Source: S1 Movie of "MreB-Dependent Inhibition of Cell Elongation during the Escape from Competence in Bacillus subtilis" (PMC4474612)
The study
The authors ask when the rod-shaped bacterium B. subtilis expresses MreB, a protein involved in building the side walls of the cell, where MreB is found in different growth phases, and whether it has a role in genetic competence, a stationary-phase state in which some cells can take up DNA.

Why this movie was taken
It is a reference and a check of a new fusion strain, NC121, in which gfp-mreB replaces mreB at its own locus, under its native regulatory sequences, as the only copy. Living cells are in exponential growth in competence medium at 37°C. Green is GFP-MreB. The strain also carries ComGA-RFP, a competence marker, but only a green signal is seen in the frames supplied. Imaging is by TIRF microscopy, which lights only a thin layer next to the glass, so mainly the near side of each cell is seen. Single panel; 200 ms exposure, 1 image per second for 2 min. No clock or scale bar is visible in the frames supplied.

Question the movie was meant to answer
How is natively expressed GFP-MreB distributed at the surface of exponentially growing cells, and how does it behave over time?

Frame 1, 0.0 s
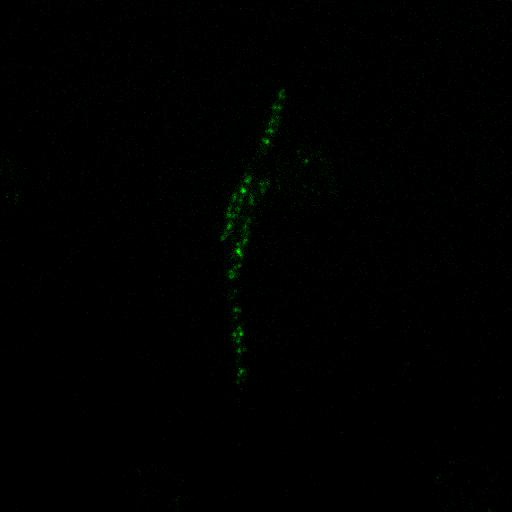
These growing *B. subtilis* cells carry MreB at the inner face of the membrane as many separate assemblies, with GFP-MreB concentrated in discrete spots and short patches along each rod and only weak signal between them. No continuous helix or cable is resolved, although patches smaller than the diffraction limit could hide short filaments. The rods lie end to end and partly side by side, probably as chains of sister cells that have not separated. The dim gaps may be poles or division sites, which MreB typically avoids, or places where the cell surface lifts out of the thin TIRF layer.

From other work, MreB polymerises with ATP into short membrane-bound filaments, alongside its paralogues Mbl and MreBH. These filaments associate with MreC, MreD, RodA and penicillin-binding proteins, which insert new peptidoglycan into the side wall. Wall synthesis drives the patches around the circumference, at tens of nanometres per second, and this helps the cell elongate as a rod of constant width.

Because the fusion is the only MreB and is natively expressed, rod-shaped cells with distinct patches suggest that it works. The 1-second series will test whether the patches move across the cell as expected; one frame cannot show that.

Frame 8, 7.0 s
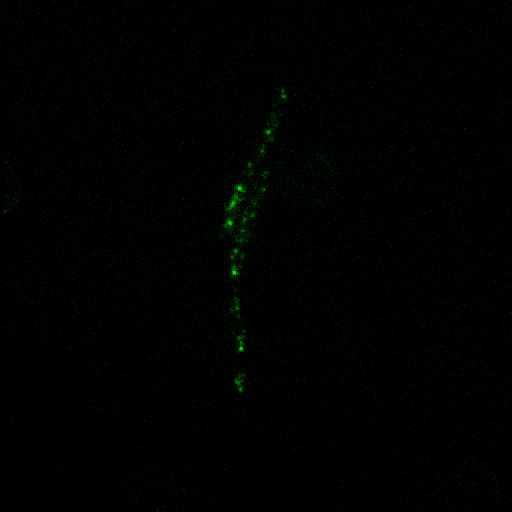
MreB assemblies travel across the near side of the cells from the first seconds, so they are mobile at the membrane and not a fixed scaffold. The pattern is largely redrawn within 7 s while the rods keep their shape and position. In the left rod of the side-by-side pair, a bright assembly runs from the partner-facing side toward the outer edge from 1 to 7 s, and the one where this rod meets the upper chain drifts the same way. Near the end of the mid-chain rod, a spot moves the opposite way across the cell from 3 to 7 s and becomes prominent, while a strong patch farther up that rod shifts sideways and dims.

These tracks have little lengthwise travel, as expected if wall synthesis drives the assemblies around the circumference. The left-rod assembly covers about 70 nm per second if the lit strip is about 0.6 µm wide, near the 55 nm/s measured elsewhere in B. subtilis (PMC5467245). Entry into and exit from the thin TIRF layer would then explain much of the turnover.

By 4 s the left rod brightens along a row of patches while its partner and most of the chain dim, and some of that loss recovers by 6-7 s. Such coordinated change probably reflects slight tilting relative to the glass rather than new MreB polymerisation.

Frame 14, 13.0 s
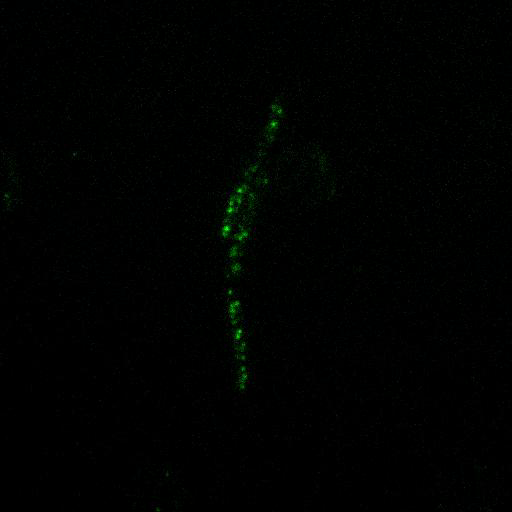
MreB assemblies keep crossing the near membrane while the chain barely moves, so this looks like the normal state of these growing cells. The crossings run both ways. In the lower rods, two neighbouring assemblies a few hundred nanometres apart travel in opposite directions from about 8 to 12 s, each at nearly constant lengthwise position. Neither stage drift nor rolling of one cell could move neighbours apart like this, so independent circling with side-wall synthesis fits best. In the upper chain, another assembly crosses most of the lit strip from 7 to 13 s.

Losses and gains fit the same motion. The patch near the end of the mid-chain rod lies toward one edge by 10-11 s and then becomes dim. In the left rod, the lowest patch weakens around 9-10 s, and a new assembly enters from the partner-facing edge and is bright by 12 s. A spot a little higher in the same rod hardly moves from 8 s, so mobile and static assemblies share a cell.

The dark gap below the mid-chain rod persists, as expected for a pole or septum. The gap between the two lowest clusters, however, largely fills with spots by 13 s, so it was probably side wall temporarily without patches, and not every gap marks a division site.

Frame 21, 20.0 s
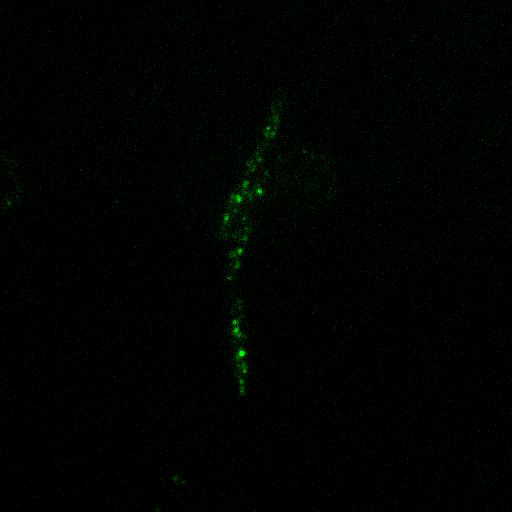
MreB assemblies are lost from view largely because they are carried to the edge of the lit strip. In the left rod of the pair, the strong lowest patch reaches the outer edge by 16-17 s and disappears there by 18 s, and another assembly just above it crosses the same way from about 14 s to 20 s. Meanwhile a spot brightens from 18 to 20 s near the upper end of the right-hand partner and begins to shift toward the left rod. New bright spots argue against bleaching as the main cause of the losses, although it may contribute.

Other assemblies are slow. A compact spot in the lower rods stands out by 18 s and shifts only slightly to 20 s, and one higher in the left rod stays in place to about 19 s. These may be paused, or be several overlapping filaments; growth by polymerisation is also possible.

The gap below the mid-chain rod stays dark, still consistent with a pole or septum. The start of the next rod lights up with spots from 13 to 17 s, some crossing in opposite directions, and is weak again by 20 s. The apparent width of the gap therefore depends on nearby patches and does not measure division.

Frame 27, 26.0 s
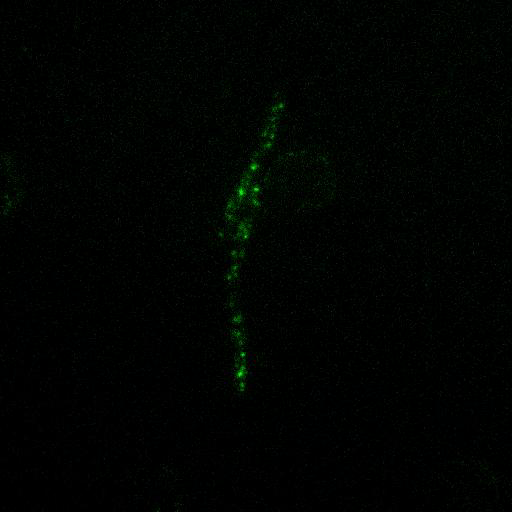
MreB in the lower rods shows what happens when assemblies meet or part on the near side of the cell. The compact spot is still single at 21 s, broadens across the rod at 22-23 s, resolves into two weaker, side-by-side spots by 24 s, and leaves a small spot near one edge by 26 s. Two overlapping assemblies moving apart around the circumference fit best, given the opposite crossings already seen; a filament breaking up could look similar.

Elsewhere an assembly in the upper chain crosses most of its width from 20 to 26 s. Where the left rod meets the upper chain, a bright assembly enters at the partner-facing edge by 23 s and moves slowly toward the middle by 26 s. In the right rod, the upper spot runs toward the left rod until 24-25 s and has begun to move back by 26 s. Such a turn could be a reversal, which single-molecule work finds to be common (PMC11208587), or one assembly taking over from another.

Weak GFP-MreB appears at the very end of the mid-chain rod from about 20 s, but the narrow band between this end and the next rod stays dark. A pole or septum there remains the best reading.

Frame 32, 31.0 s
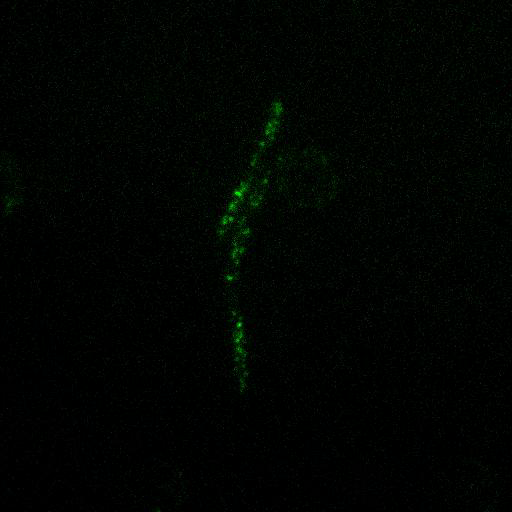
MreB assemblies in the upper chain pass along neighbouring paths in opposite directions: one crosses the lit strip from 26 to 31 s while another, about half a micrometre farther along the chain, moves the other way from 27 s. The rods stay in place, so only independent movement of each assembly around the circumference explains this well.

In the lowest rods, the strongest signal shifts from the far end to their upper part by replacement, not by travel along the cell. The bright spot near the far end crosses toward the opposite edge from 27 s and fades there by 29-30 s, while a separate patch higher up moves from one edge toward the middle by 30-31 s.

Speeds differ: the assembly where the left rod meets the upper chain, strong since about 23 s, has slowed near the middle of the strip and is still visible at 31 s. The upper spot of the right rod, by contrast, completes its return toward the outer edge by 30 s. A row of spots sharpens along the left rod by 31 s as its partner stays dim, perhaps through tilting.

At the end of the mid-chain rod, a compact spot persists from 28 s beside the still dark gap, so MreB can sit close to a probable pole or septum.

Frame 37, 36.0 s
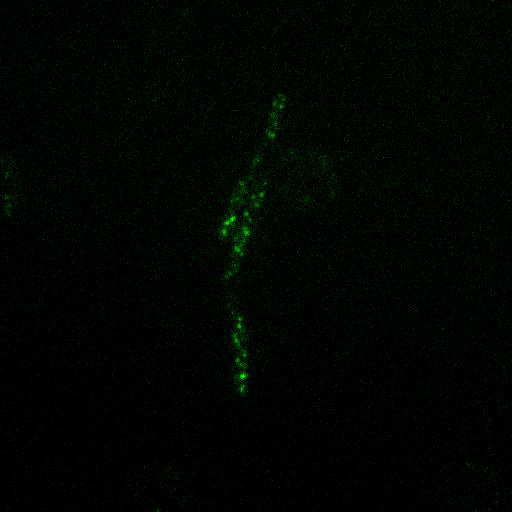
MreB assemblies meet and pass across the cell near the lower end of the left rod. Two neighbouring spots at 31 s, one near each edge, converge into one bright patch at 32-33 s, which stretches into separate spots by 35-36 s. One moves toward the outer edge while the other moves toward the partner, so the brightening is best explained by overlap of assemblies circling in opposite directions; brief filament growth and breakup is the alternative.

At the end of the mid-chain rod the spot reaches one edge by 32-33 s while a second enters from the other edge and follows it, which makes the signal look broad and then double before it fades by 36 s. Successive assemblies can therefore take nearly the same path.

The assembly where the left rod meets the upper chain weakens from 33 s as it nears the outer edge, so it too was crossing, only slowly. In the lowest rods, a strong spot enters near the far end from 34 s, again by local replacement. In the upper part of the same rods, an assembly stays fixed in mid-strip from 30 s throughout this interval, the clearest static one so far.

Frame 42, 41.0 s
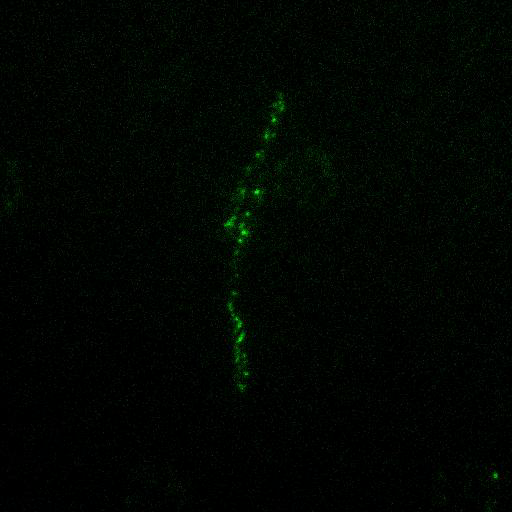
MreB gives one of its clearest tracks in the right rod of the pair: an upper spot leaves the outer edge at about 36 s and advances steadily past the middle by 41 s at nearly constant lengthwise position, brightening as it comes over the glass. This is what circling with wall synthesis predicts, and its speed is about 70 nm per second if the lit strip is about 0.6 µm wide. The far-end spot of the lowest rods likewise crosses and fades at the opposite edge by 39-40 s.

Other assemblies hold their place: one in the upper part of the lower rods stays in mid-strip, and one lower in the right rod shifts only slowly. Near the lower end of the left rod, separate spots give way to one dominant patch by 38-39 s, which becomes an oblique streak at 41 s, probably through overlap or brief filament growth.

In the lower rods, short slanted bands form by 40-41 s. Their zigzag resembles part of a helix, but separate spots lay there seconds earlier, so transient alignment of patches is likelier than a continuous cable. The upper chain resolves into a sharp row of spots at 41 s, perhaps partly through tilt or focus.

The end of the mid-chain rod dims while spots appear at the start of the next rod. The dark stretch looks wider, but the narrow boundary between the rods has not moved.

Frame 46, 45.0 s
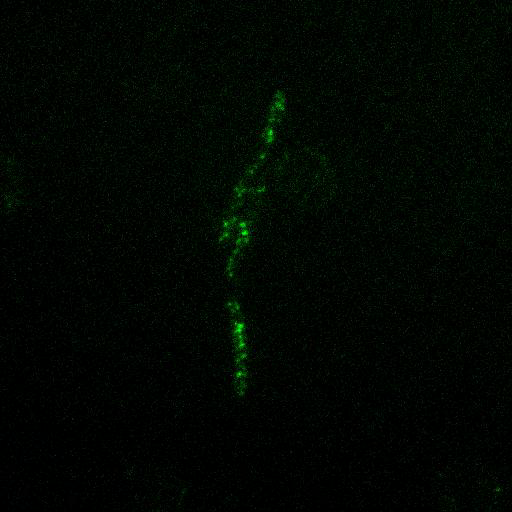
MreB's apparent zigzag in the lower rods breaks up within seconds: the slanted bands blur together by 43 s and separate spots remain at 45 s. This supports chance alignment of independent assemblies over a continuous helical cable.

In the right rod of the pair, the upper spot completes its crossing and reaches the edge facing the left rod at 43 s. A second assembly appears at the outer edge by 44 s, which makes the signal look spread across the rod, and it starts to follow the same direction by 45 s. Replacement by an assembly entering from the far side explains this better than a sideways jump of the first. Lower in the same chain, a bright spot stays put throughout, so mobile and static assemblies still coexist. The left rod's streak gives way to several spots.

MreB refills the end of the mid-chain rod from 43 s, and the spot at the start of the next rod fades. The narrow dark boundary between them stays in place while patches beside it come and go, as expected for a pole or septum.

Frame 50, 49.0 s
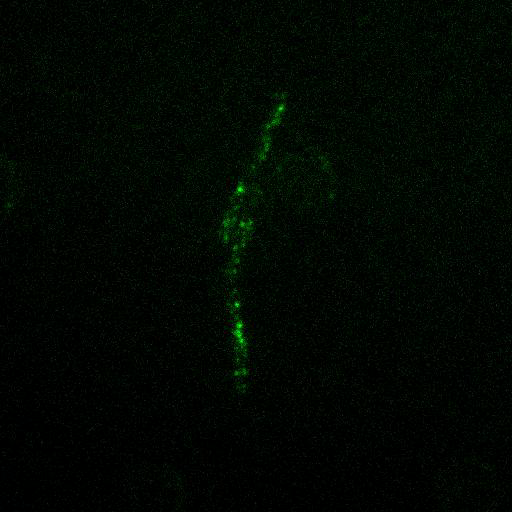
MreB assemblies continue to cross the cell at different speeds. In the lowest rods, the far-end spot passes mid-strip at 44-45 s, is compact and bright near the opposite edge at 47-48 s, and at 49 s leaves only weak signal spread across the rod, as expected when an assembly is carried out of the lit layer. Just below the dark gap, signal spread across the rod at 45 s gives way to one compact spot by 48-49 s, through convergence or local assembly.

Where the left rod meets the upper chain, one spot strengthens by 47 s near the outer edge and has begun to shift slowly inward by 49 s, as a fainter one across from it fades. In the right rod, the spot that stayed put low down fades from 46 s, so it too was temporary, whereas an assembly in the upper part of the lower rods remains near mid-strip.

Weak spots at the rod ends bordering the dark gap make it look narrower by 49 s, so its apparent width again follows nearby patches. The boundary itself holds no patch, which still fits a pole or septum.

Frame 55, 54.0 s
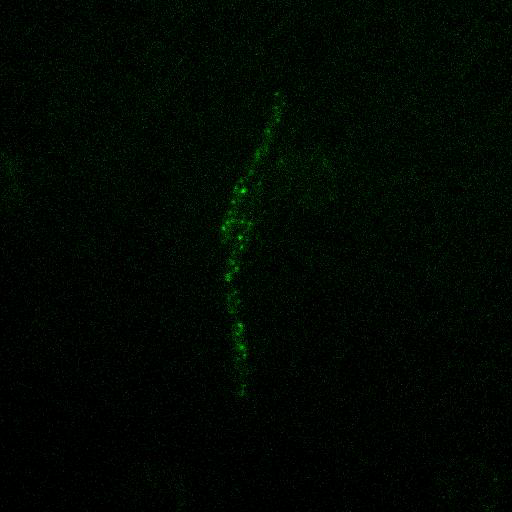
MreB's bright assembly where the left rod meets the upper chain moves slowly from the outer half of the strip, past the middle, to the partner-facing half by 54 s. At roughly 45 nm per second it is slower than many crossings, but it is not static. In the right rod of the pair, another assembly enters at the edge facing the left rod by 51-52 s and advances toward the middle by 54 s. Both fit circling around the circumference.

The compact spot just below the dark gap weakens by 50 s, gives way to neighbouring spots by 51-52 s and leaves diffuse signal across the rod at 54 s, through assemblies parting or local disassembly. The last signal at the far end of the lowest rods also fades by 51 s.

In the mid-chain rod, MreB stays weak until 53 s, then several staggered spots brighten together at 54 s. So many appearing within a second suggests tilt or focus rather than synchronous assembly.

At 54 s, spots form a thin transverse line across both rods of the pair. MreB cannot bridge separate cells, so this is probably chance alignment of independent assemblies.

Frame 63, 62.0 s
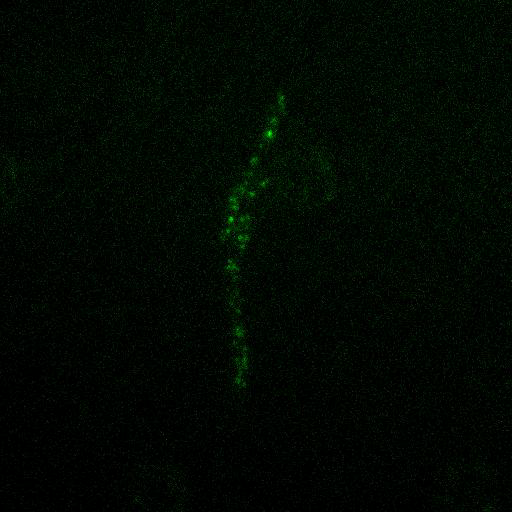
MreB shows that even its longer-lived assemblies pass out of view. The one where the left rod meets the upper chain, now near the partner-facing edge, weakens from 55 s and is no longer distinct by 58 s. The transverse line across the paired rods breaks into separate spots by 55 s, supporting chance alignment.

In the right rod, the assembly that entered at 51-52 s continues past the middle to 58-59 s, when it is brightest, and by 61-62 s the signal has shifted back the other way among weaker neighbours. That may be a reversal or a second assembly taking over. In the upper chain, a spot enters at one edge at about 59 s and is compact and bright near mid-strip by 61-62 s, while a new spot enters the upper end of the right rod from the edge facing the left rod. Between the mid-chain and lowest rods, two side-by-side spots at 57 s become one by 58-59 s and then disperse, through overlap or filament loss.

The mid-chain rod dims meanwhile and patches look softer across the chain as diffuse background peaks, so focus or illumination depth contributes here.

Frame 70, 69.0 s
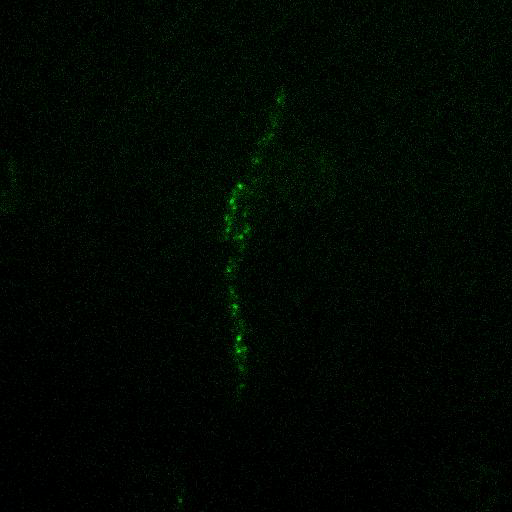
MreB assemblies keep crossing and replacing one another, and bright spots still form after more than a minute, so bleaching has not removed the mobile pool. In the upper chain, the compact spot reaches one edge by 64-65 s while a second, slightly farther along the rod, moves the other way from 64 to 68 s. Their overlap makes the signal look stretched along the rod, then it fades to a weak streak by 68-69 s.

Between the mid-chain and lowest rods, a spot enters at one edge by 66 s and is already moving toward the middle at 68-69 s, while one of two compact spots just below it advances the opposite way. These opposite shifts fit independent circling; the upper chain dims meanwhile, so tilt or focus may alter which spots stand out.

The spot at the right rod's upper end crosses away from the left rod and is nearly lost by 67 s. A bright spot forms by 68-69 s where the left rod meets the upper chain, so a stretch of side wall that lost its assembly can be reoccupied. The oblique line low in the right rod at 68 s is probably another chance alignment.

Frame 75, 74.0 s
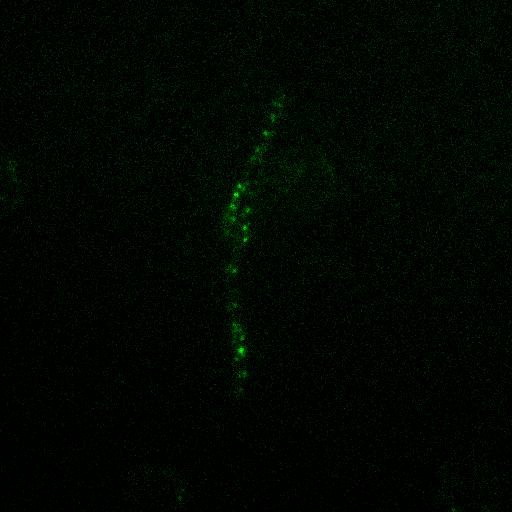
MreB assemblies in neighbouring rods cross in opposite directions. In the mid-chain rod, a spot near one edge at 69-71 s shifts toward the opposite side by 73-74 s, leaving weaker signal behind. At the start of the next rod, a spot travels the other way from 69 to 73 s and fades near the edge. The rods stay in place, and opposite shifts at nearly constant lengthwise positions are hard to explain by drift. Assemblies circling independently with side-wall synthesis fit best, as in the earlier crossings.

In the lowest rods, signal stretched across the rod at 69 s becomes one bright assembly that lies past the middle by 71-72 s and has begun to shift back by 74 s. This could be a reversal, or overlap of two assemblies passing. The spot above it crosses and is lost near the edge after 71 s.

MreB's oblique line low in the right rod dissolves by 70 s, as expected for chance alignment. The upper chain looks diffuse at 72-73 s but shows several spots together at 74 s, probably through focus or tilt rather than synchronous polymerisation.

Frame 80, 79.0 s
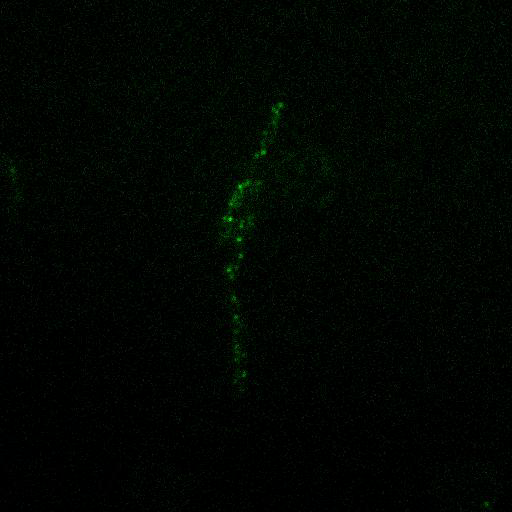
MreB again runs across the cell in both directions. In the upper chain, a spot that is distinct by 75 s shifts steadily from one edge toward the other through 79 s, crossing most of the lit strip. The low spot in the right rod of the pair moves the opposite way from 74 to 79 s. Both hold nearly constant lengthwise positions while the rods stay in place, so stage drift cannot explain them, and independent circling with side-wall synthesis fits best. If the lit strip is about 0.6 µm wide, the upper-chain spot moves at about 80 nm per second, within the tens of nanometres per second known for this motion.

In the lowest rods, the bright assembly drifts back toward the edge it came from and weakens by 76-78 s, leaving small spots, so it too was temporary.

MreB spots also form a single file between the mid-chain and lowest rods by 77-78 s. They lie within the next rod, however, and the narrow dark boundary at the end of the mid-chain rod remains free of patches, as expected for a pole or septum.

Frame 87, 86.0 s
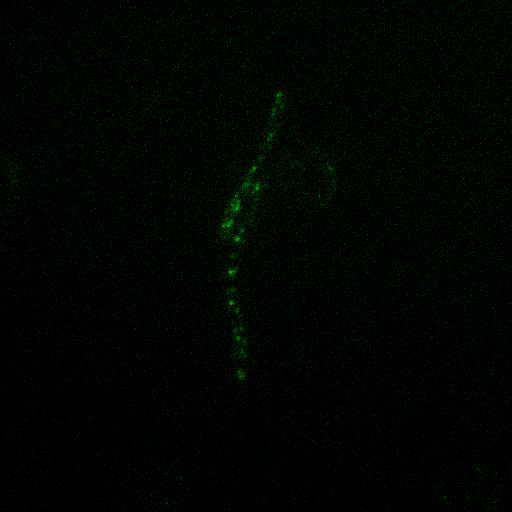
MreB shows neighbouring assemblies in one rod moving in opposite directions across it, again supporting independent circling. In the mid-chain rod, a distinct spot near one edge shifts steadily toward the other from 79 to 85 s at nearly constant lengthwise position, then dims by 86 s as it nears the edge of the lit strip. The assembly just below it stays almost still until 82-83 s, looks double at 84 s and then lies farther toward the other side. If both lie in the same cell, rolling cannot explain this, although replacement could explain the second shift.

Another crossing appears just above the pair in the upper chain: a spot emerges at one edge at 81 s, is strong by 82-84 s and drifts steadily sideways until 86 s. By contrast, the spot low in the right rod, which was moving before 79 s, now hardly shifts. It lies near the edge, where circling would show little sideways travel, so it may have paused, slowed or been replaced.

The left rod brightens along much of its length at 81-82 s, then dims, probably partly through tilt or focus.

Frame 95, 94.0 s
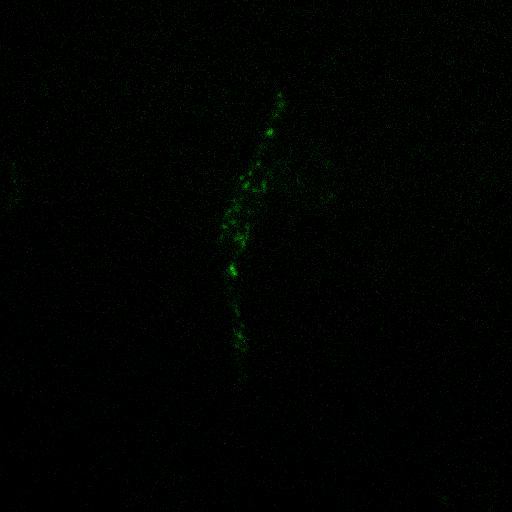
MreB gathers strongly in the mid-chain rod while its signal fades along the lower rods. The mid-chain signal is modest to 90 s, brightens at 91 s and by 94 s is stretched obliquely: two neighbouring assemblies a few hundred nanometres apart are separating, one shifting toward each edge. Overlap as they passed explains the brightening, although local filament growth may add to it.

Below it, the dark stretch widens because the spot at the start of the next rod, which crossed the lit strip during the preceding seconds, is lost near the edge by 93 s. The lower rods dim as well, so tilt or focus probably contributes there.

At the top of the pair's right rod, a separate spot crosses from the edge facing the left rod to the outer edge between about 86 and 93 s, at nearly constant lengthwise position, another circling track. Low in the same rod, the stalled spot broadens across the cell by 90-91 s and becomes diffuse by 94 s, so its pause was temporary.

In the upper chain, diffuse signal at 90 s gives way to two spots, then one compact spot by 93-94 s.

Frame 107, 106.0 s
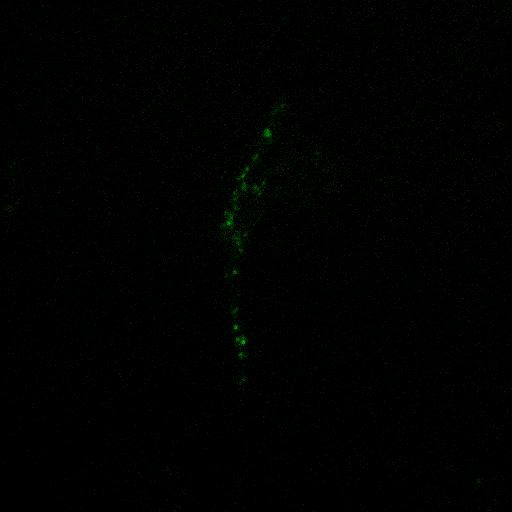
MreB's strong mid-chain signal resolves into two assemblies. One moves off toward one edge by 96-98 s, which makes the signal look broad; the other remains as a compact spot at 98-100 s, drifts only slightly toward the opposite side and fades to a weak spot by 106 s. A paused or slow assembly fits the second, but since the chain as a whole also dims, its fading need not mean disassembly.

Assemblies brighten elsewhere meanwhile. Where the left rod meets the upper chain, two assemblies come together into a bright patch at 96-100 s and separate by 102-104 s. At the start of the rod below the dark gap, a spot crosses the strip from about 97 to 105 s, while the lower rods regain compact, bright spots by 106 s. In the upper chain, a spot weakens at 100-102 s, broadens across the rod at 104 s and is compact again by 106 s, as expected if assemblies meet and overlap there.

At the top of the right rod, the signal moves back from the outer edge to the inner half between 97 and 104 s, so the outward track has ended, by reversal or replacement.

By 104-106 s, MreB spots run in near single file from the upper chain into the left rod. They remain separate, so this is no continuous cable.

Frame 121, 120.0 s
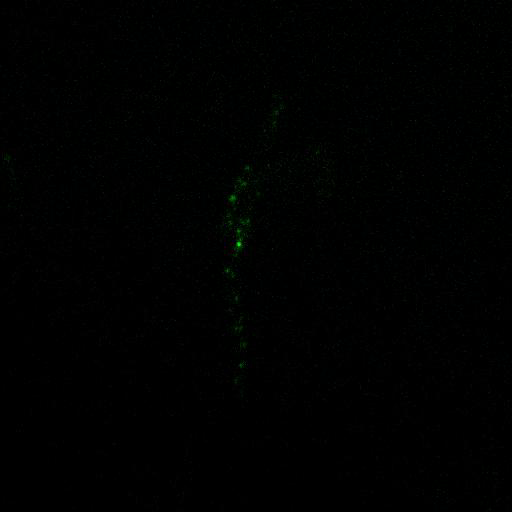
MreB assemblies keep moving and re-forming to the end of the recording. In the mid-chain rod, the weak spot near one edge moves steadily back across the strip from 108 to 114 s, brightening on the way, and then stays near the opposite edge through 120 s at nearly constant lengthwise position. A paused assembly that resumes movement in the other direction would explain this, as would replacement by a neighbour. The fading by 106 s was therefore not a lasting loss of MreB from this site.

A compact assembly forms low in the right rod by 118 s and remains brightest at 120 s, probably through filament growth or overlap, and the left rod gains a distinct spot. The lower rods and upper chain dim. The diffuse background outside the cells, which rose for the first minute, has fallen with them, so focus or illumination depth probably contributes as well as bleaching.

Over two minutes, GFP-MreB thus remains in discrete assemblies. Many circle around the cell in either direction at tens of nanometres per second, others pause, and no lasting helix forms. This fits functional MreB moving with side-wall synthesis, but wall growth itself is not measured here.

